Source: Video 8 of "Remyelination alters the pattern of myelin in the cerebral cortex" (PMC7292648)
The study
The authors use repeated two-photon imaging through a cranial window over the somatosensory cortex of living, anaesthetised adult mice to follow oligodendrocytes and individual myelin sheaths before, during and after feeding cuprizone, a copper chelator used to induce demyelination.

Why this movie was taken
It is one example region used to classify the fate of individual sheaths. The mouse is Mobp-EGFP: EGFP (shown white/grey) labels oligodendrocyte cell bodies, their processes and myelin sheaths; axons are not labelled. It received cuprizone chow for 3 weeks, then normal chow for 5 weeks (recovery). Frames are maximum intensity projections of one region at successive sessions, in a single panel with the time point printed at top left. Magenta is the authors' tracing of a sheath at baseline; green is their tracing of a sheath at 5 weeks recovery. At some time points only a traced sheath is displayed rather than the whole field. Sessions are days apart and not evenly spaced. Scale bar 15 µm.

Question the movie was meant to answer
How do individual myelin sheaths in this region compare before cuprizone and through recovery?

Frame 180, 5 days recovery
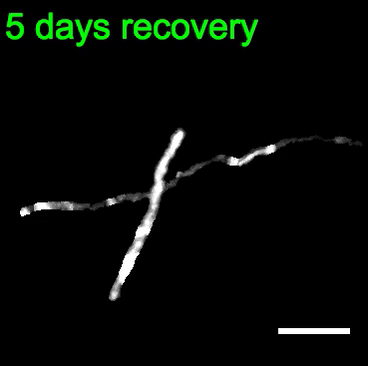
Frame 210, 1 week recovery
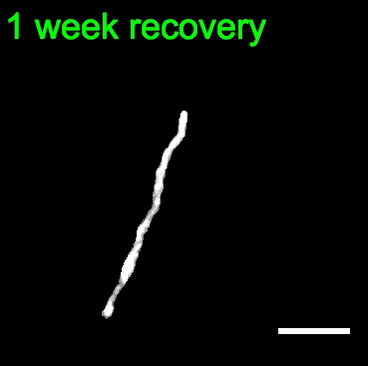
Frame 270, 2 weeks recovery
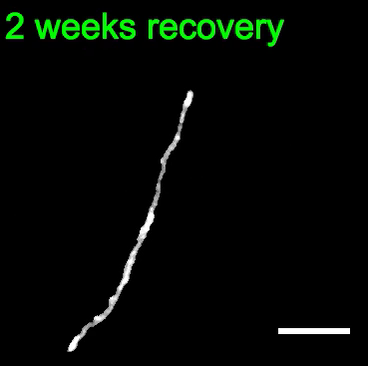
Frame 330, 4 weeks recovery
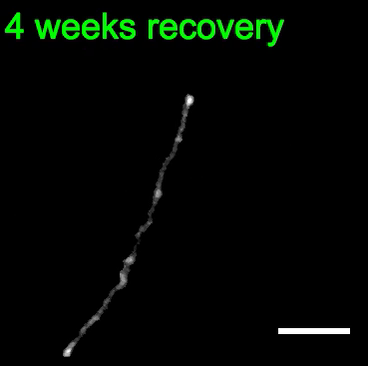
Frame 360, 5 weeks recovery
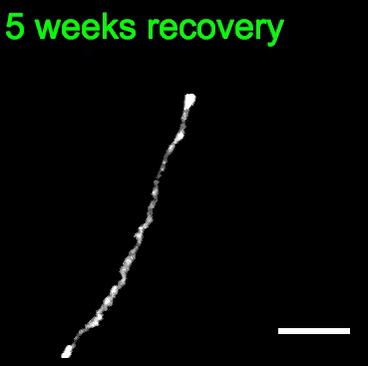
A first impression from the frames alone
The recurrent swelling on the new sheath sits where the oligodendrocyte process meets it, so it may mark the cell's attachment point. Seen: the swelling at 5 days, 1 week and 10 days lies, within a few µm, at the same place as the paired enlargements at 3 and 4 weeks. It is indistinct at 2 weeks. When the field is unmasked at 5 weeks, the thick process from the bright soma reaches the sheath at that place, between the positions of the two enlargements. Established: each internode is joined to its cell by a cytoplasmic process, often near mid-internode. Inference: the swelling may be the junction where cytoplasm enters the sheath, not a transient pocket or early degeneration. This would strengthen the bright cell as parent and suggest it was connected by 5 days of recovery, although its process is masked at those times.

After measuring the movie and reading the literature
Lasting thick spot where cell arm meets sheath
One newly made myelin sheath keeps a thick spot in the same place for about a month, next to where an arm of the new myelin-making cell reaches it, and a second new sheath in the same field shows a similar but weaker match, yet a third sheath recording and a published example do not, and flat images cannot prove a connection.

Two tests that the attachment claim needs could not be run: continuity of process and sheath in depth, and a comparison over many sheaths. What follows is therefore limited to three sheath recordings, two of them in one field.

The thick spot is real and stays in place. The file holds one still per session. In 7 of 7 sessions a local maximum lies at y=260–268, joined at 3 and 4 weeks by a partner 3.3–3.8 µm away. It is the only site on this sheath that recurs beyond chance (rank 0.93, p<0.001), while the sheath grows from 39 to 62 µm. It is not always the largest swelling, and early sessions are heavily saturated.

At 5 weeks a thick process from the new oligodendrocyte reaches the sheath's edge about 1.5 µm from the spot. Video 9 shows the same place without the green overlay: the process breaks into branches, some appearing beyond the sheath. One may join it or all may pass. The field at earlier sessions is hidden.

The second new sheath, in Video 9, is a clearer case. Its one lasting spot is at y=222 (rank 0.85, p=0.007). A thin process leads there and stops: brighter than its surroundings along 94% of a corridor trace, up to 55 on the near side and no more than 13 on the far side. A brighter structure crossing at y≈262 leaves no lasting spot. This favours a join over a crossing, with one example of each.

Several measurements go the other way. The Video 9 result is not significant when sessions are split. Video 10 has no significant site. An old sheath before loss also carries a lasting spot, at y=143, with no known join. The authors' marked join, followed for 14 days, shows no swelling, and one of two stills shows none clearly.

The paper already says which cell formed this sheath and defines novel sheaths by their connection. It maps join positions, finding them random along the internode. Figures 3, 5, 6 and 7 do not plot thickness at the join. Cytoplasm-filled spaces in myelin are known.

Judgement: the observation is confirmed. Attachment is the leading reading for this one sheath at slightly under even odds. Cytoplasm as the content, the process as the cause, and connection by 5 days are untested. A general rule is not supported.

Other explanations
1. Coincidence beside a branching hub (about 30%). For: dense fan of branches, lasting spot elsewhere on an old sheath, published joins without swelling, Video 10 negative. Against: the Video 9 match and its single crossing control.

2. Stray light or the tracing mask taking in the process (about 15%). For: crowded place, saturated early sessions, surroundings hidden then. Against: at 5 wk the masked sheath at y=252–268 (158–196) is no brighter than at y=300 (208) or y=316 (222); the second thick process crossing at y≈320 gives inconsistent ranks (0.93, 0.65, 0.15, 0.78, 0.97; max-p 0.86). Against this defence: masked-to-projection ratios do rise towards overlap at y=252–264, so some overlap exists.

3. Axonal feature under the sheath, such as a varicosity (about 7%). Axons are unlabelled. On the old Video 9 sheath the signal at y=222 was not significant (0.64), but y=216 was raised (0.74, pointwise p 0.04), so this is not excluded.

4. Early degeneration or transient swelling (about 3%). Against: the sheath grows from 39 to 62 µm and survives 5 wk.

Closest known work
PMC7292648 (source, opened; nearest): same reporter, join points located and followed. Left as new: only whether local thickness marks the join, which its one worked example does not show.

PMC7525521 (opened by keyword): new cortical internodes in vivo with ultrastructure; returned passages report comparable compaction and cytoplasmic spaces in restored and de novo internodes, nothing on swelling at the join.

PMC13533835 (opened by keyword): cytoplasm-filled spaces in myelin with occasional local enlargement; returned passages do not place these at the connecting process.

PMC13676743 (opened by keyword): volume EM of early myelinating cells; passages concern nodes and paranodes.

PMC7618902 (opened; abstract and introduction passages): swellings of damaged myelin that can resolve; differs in cause.

PMC13273360 (not opened, search abstract only): protrusions and whorls on new optic-nerve sheaths.

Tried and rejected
Frame-by-frame tracking (frames within a session identical, sd 0.00). Unconstrained tracing of the thin process took the brighter y≈262 route; replaced by a corridor trace with shifted controls. Depth from Video 8/9 differences: the projections differ for several structures, but the thick process and the sheath are in both, so they are not ordered in z. Flank correlation for Video 8 (0.66 left, 0.60 right): equally high on both sides, smooth profiles, one hub, so weak; for Video 9 it failed (nan). Video 10: no site above chance. Splitting the sessions weakened both sheaths' results. Profile scripts crashed in checks and were corrected in a check.

